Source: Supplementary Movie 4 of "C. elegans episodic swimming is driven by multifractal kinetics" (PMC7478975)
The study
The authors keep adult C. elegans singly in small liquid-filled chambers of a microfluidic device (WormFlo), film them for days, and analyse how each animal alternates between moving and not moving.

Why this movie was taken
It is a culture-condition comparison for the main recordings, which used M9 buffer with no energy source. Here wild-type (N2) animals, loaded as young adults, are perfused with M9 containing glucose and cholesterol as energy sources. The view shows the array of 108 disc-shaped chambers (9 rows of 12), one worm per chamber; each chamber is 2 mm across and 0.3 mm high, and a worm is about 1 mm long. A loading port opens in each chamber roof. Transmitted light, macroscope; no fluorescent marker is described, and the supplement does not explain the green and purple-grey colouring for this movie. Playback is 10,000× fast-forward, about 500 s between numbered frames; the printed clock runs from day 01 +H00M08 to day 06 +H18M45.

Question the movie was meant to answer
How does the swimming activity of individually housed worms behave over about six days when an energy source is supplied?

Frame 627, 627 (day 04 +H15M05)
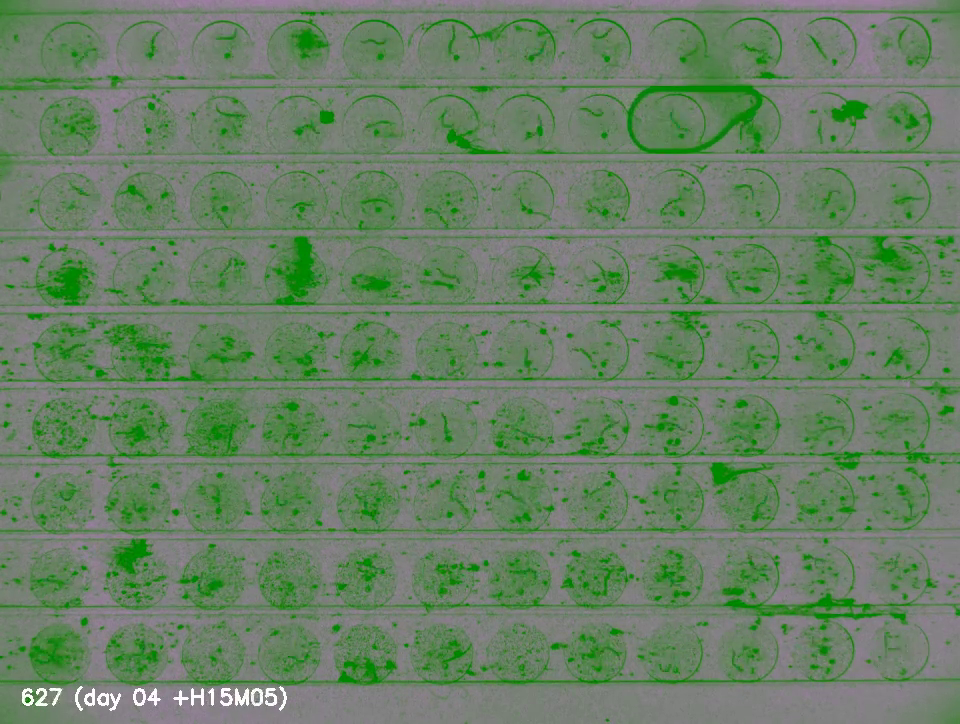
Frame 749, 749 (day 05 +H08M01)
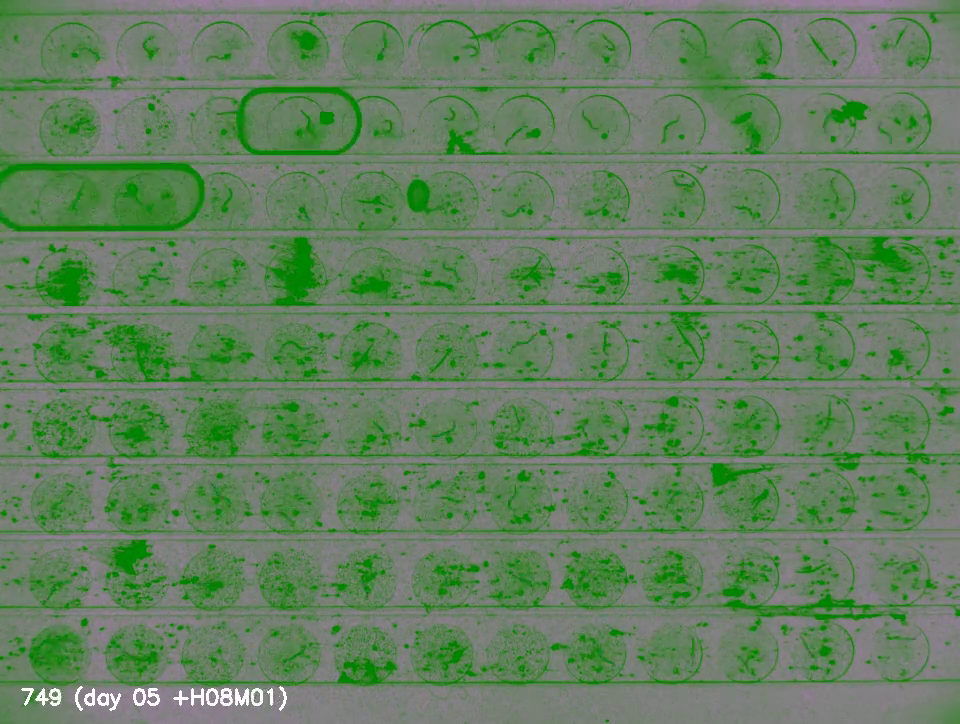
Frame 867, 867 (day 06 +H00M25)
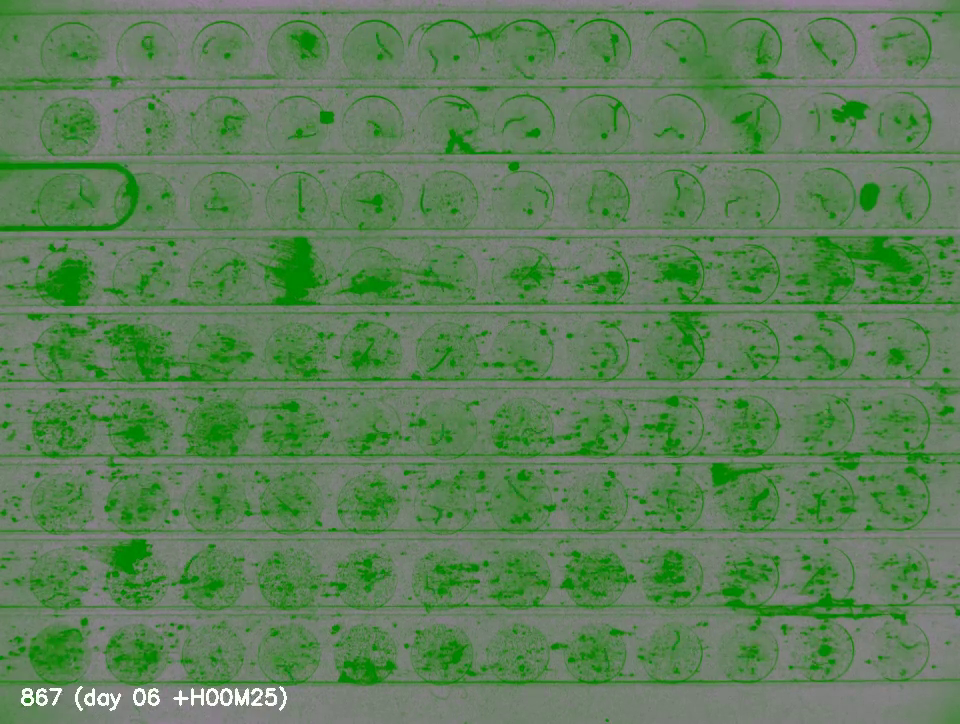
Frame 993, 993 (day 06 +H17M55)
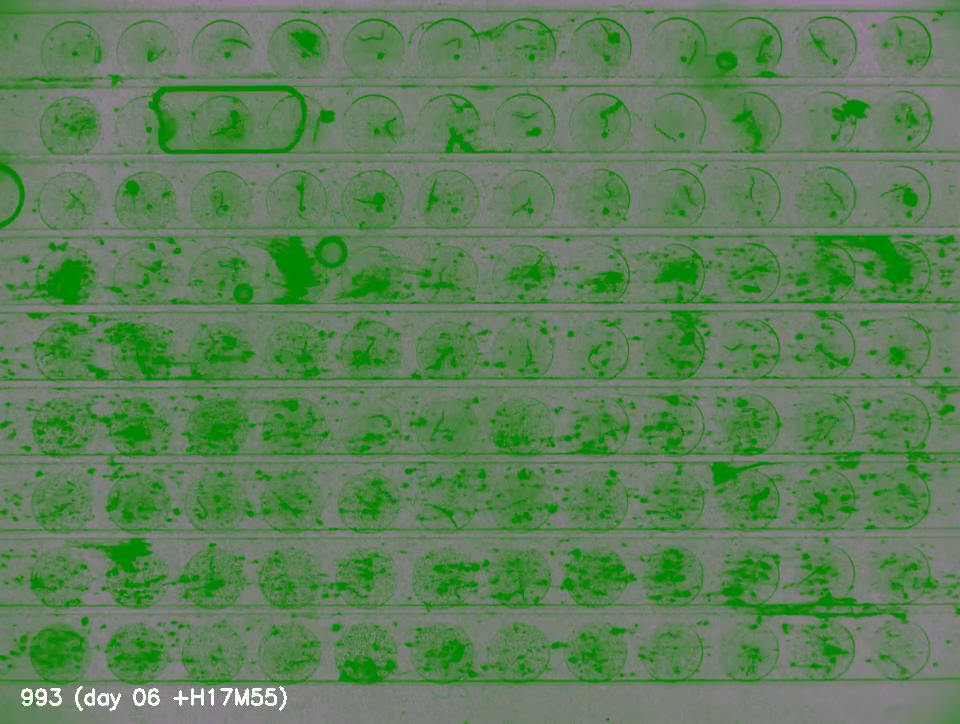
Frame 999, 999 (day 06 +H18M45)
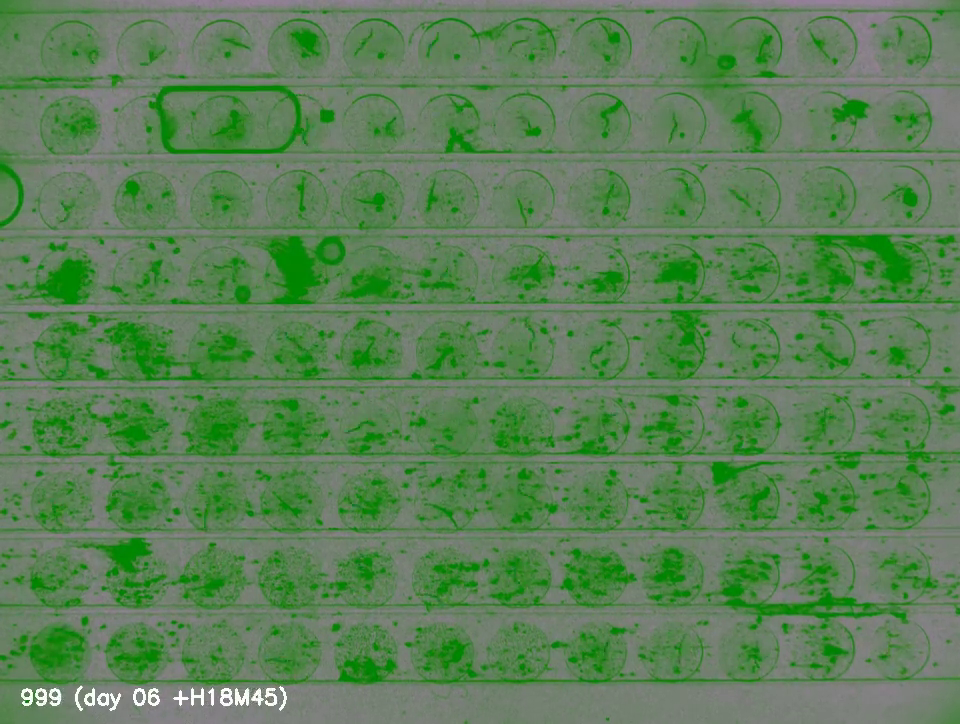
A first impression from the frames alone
Late decline may mix permanent stopping with hour-long rests. The notes count about 19 chambers with almost no change over the 17 hours to frame 993, but 38 with none over the last 50 minutes. They also count 63 with some change and only 46 with change in every sample. The window lengths differ, but the gap suggests that up to about 19 animals were pausing for an hour or so and not permanently stopped, and about 17 more moved intermittently. On day 1 nearly every comparison showed change. Fading activity could therefore include longer rest bouts in living worms as well as deaths, which matters directly for a study of episodic swimming.

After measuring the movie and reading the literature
Late still worms: mostly stopping, few clear rests
Of 38 fed worm chambers still for the last 50 minutes, 22 had shown some change in the previous 18 hours, but most of these were winding down, and long pauses followed by more movement, though commoner late in the film, affected few worms and were seldom clearly swimming again.

Two limits come first. Nothing here tests whether a still worm is alive, and views 1000 s apart hide shorter rests. A formal mixture of rests and terminal stillness was not fitted.

The first reader saw more chambers still over the last 50 minutes than over the last 17 hours, and suggested that living worms were taking hour-long rests. The counts hold: of 101 usable chambers, 38 were still at the end, 16 for the whole last 18 h, and 47 moved in every last comparison. A short window must always hold more still worms than a long one, so the question is what the 22 extra worms were doing.

Most were winding down. Their movement fell from 24% to 13% of samples across the last 18 h, and large movements from 10% to 3%. Many were bent around debris, tilting slowly or hidden by growth. Thirty-three worms that stopped earlier show a similar course: little stillness until about 12 h before their last movement, then still in a median 58% of samples.

Checking my own back-test changed it. The first version counted bubble-masked samples as still; five of its twelve resuming worms were such errors. In the clean version, 19 of 29 worms in the same state on earlier days showed some later change within 17.5 h, 13 did so repeatedly at a low threshold and 7 with large movements. Of those 7, one (k91) clearly moved about; the others shifted slightly, were bent around a lump, or were obscured.

Some evidence favours the reader. Among worms still moving, finite pauses of about an hour or more rose from 0/93 to 7/57, and a few of the 22 moved often until late. My comparison with 59 surviving worms is biased, because they were chosen for moving late. So long pauses exist and become commoner in this fed movie, in few worms. The unfed movie has the same gap in counts but not this rise, and no distinct half-day decline.

A few worms lay rigid for many hours before movement resumed. In k71 the later mover was about half the length, smaller than in all 50 comparison worms; k46 was less distinctive and k91 not at all. Internal hatching is a serious possibility for k71, but no larva was resolved.

The source paper already reports longer inactive times late in unfed worms and plots gaps in five fed ones; weak movement before death is known from ageing worms. What remains is a modest count in one fed movie, with cause untested.

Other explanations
1) Hour-long rests in living worms as the main source of the 22 (about 30%). For: 7 of 57 moving worms had a finite long pause in the last 17.5 h; 19 of 29 earlier cases changed later; k84, k91, k97, k44, k16, k43 of the 22 moved in 35-67% of late samples. Against: 7 of 29 made repeated large movements and only 1 of those 7 looked like free movement. 2) Measurement confounds as the main source (about 10%; certain as a contributor): dark growth, bubbles, shared disturbance at frames 881/883. k19, k23, k24, k29 and k31, counted as still-then-resuming in my first back-test, were moving or hidden under masked bubbles. 3) Internal hatching, with larvae as later movers, in a few early cases. k71 lay rigid from about frame 115 to 217 (about 14 h by eye; 11.4 h unbroken by measurement) and afterwards its mover had 0.43 of the area and 0.55 of the length, below all 50 comparison worms. k46 (straight, nearly in place about frames 353-497; longest unbroken run 7.5 h) gave 0.56 and 0.60, with 4 of 50 comparison worms as low. k91 gave 0.64 and 0.77, with 5 and 9 of 45 as low, not distinctive. About 50% for k71, 35% for k46, cannot tell for k91. No larva was resolved, and slow movement also shrinks this measure.

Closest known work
Nearest opened: PMC7478975 (source). Same: swim-rest alternation, and longer inactive times late, in unfed worms. What is left as new is only the count for fed worms (long pauses in 0/93 to 7/57 moving worms) and the attempt to separate pauses from stopping. PMC9524676 (opened in passages): stages of vigorous, weak, alive-but-not-moving and dead; the wind-down here resembles it; differs in being ageing crawlers on plates. PMC2834598 (opened in passages): quiescence in liquid, wild-type mean 4.8 min in the first 180 min; same behaviour, much shorter assay. Abstracts only: PMC7660079 (worms barely move in their last days, so stillness misjudges death), PMC3229504 (internal hatching in worms starved as L4s), PMC7939084 and PMC6834590 (adult sleep in microfluidic devices).

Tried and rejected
My first back-test (13 of 76 overlapping instances) is withdrawn. It counted masked samples as still; counted per worm it became 12 of 34 (9 to 19 of 34 worms ever resuming, depending on threshold), and 5 of those 12 were bubble errors on viewing. The clean version is a check. The call-40 moving-worm cohorts had the same fault (unfed 35/35 at frame 861 is a mask artefact) and were replaced by a check. A global-disturbance mask in a check wrongly removed early unfed samples; its unfed numbers were dropped. Several finite fed runs of 5 h or more ended at a bubble or the 881/883 disturbance (k9, 14, 17, 28, 42, 49); unfed runs in k59 and k69 ended with an out-of-focus moving object. Synchronised resumption: at most 4 fed chambers in one sample. A formal mixture fit was not run: the end of the film cuts off the outcome and debris adds false movement.

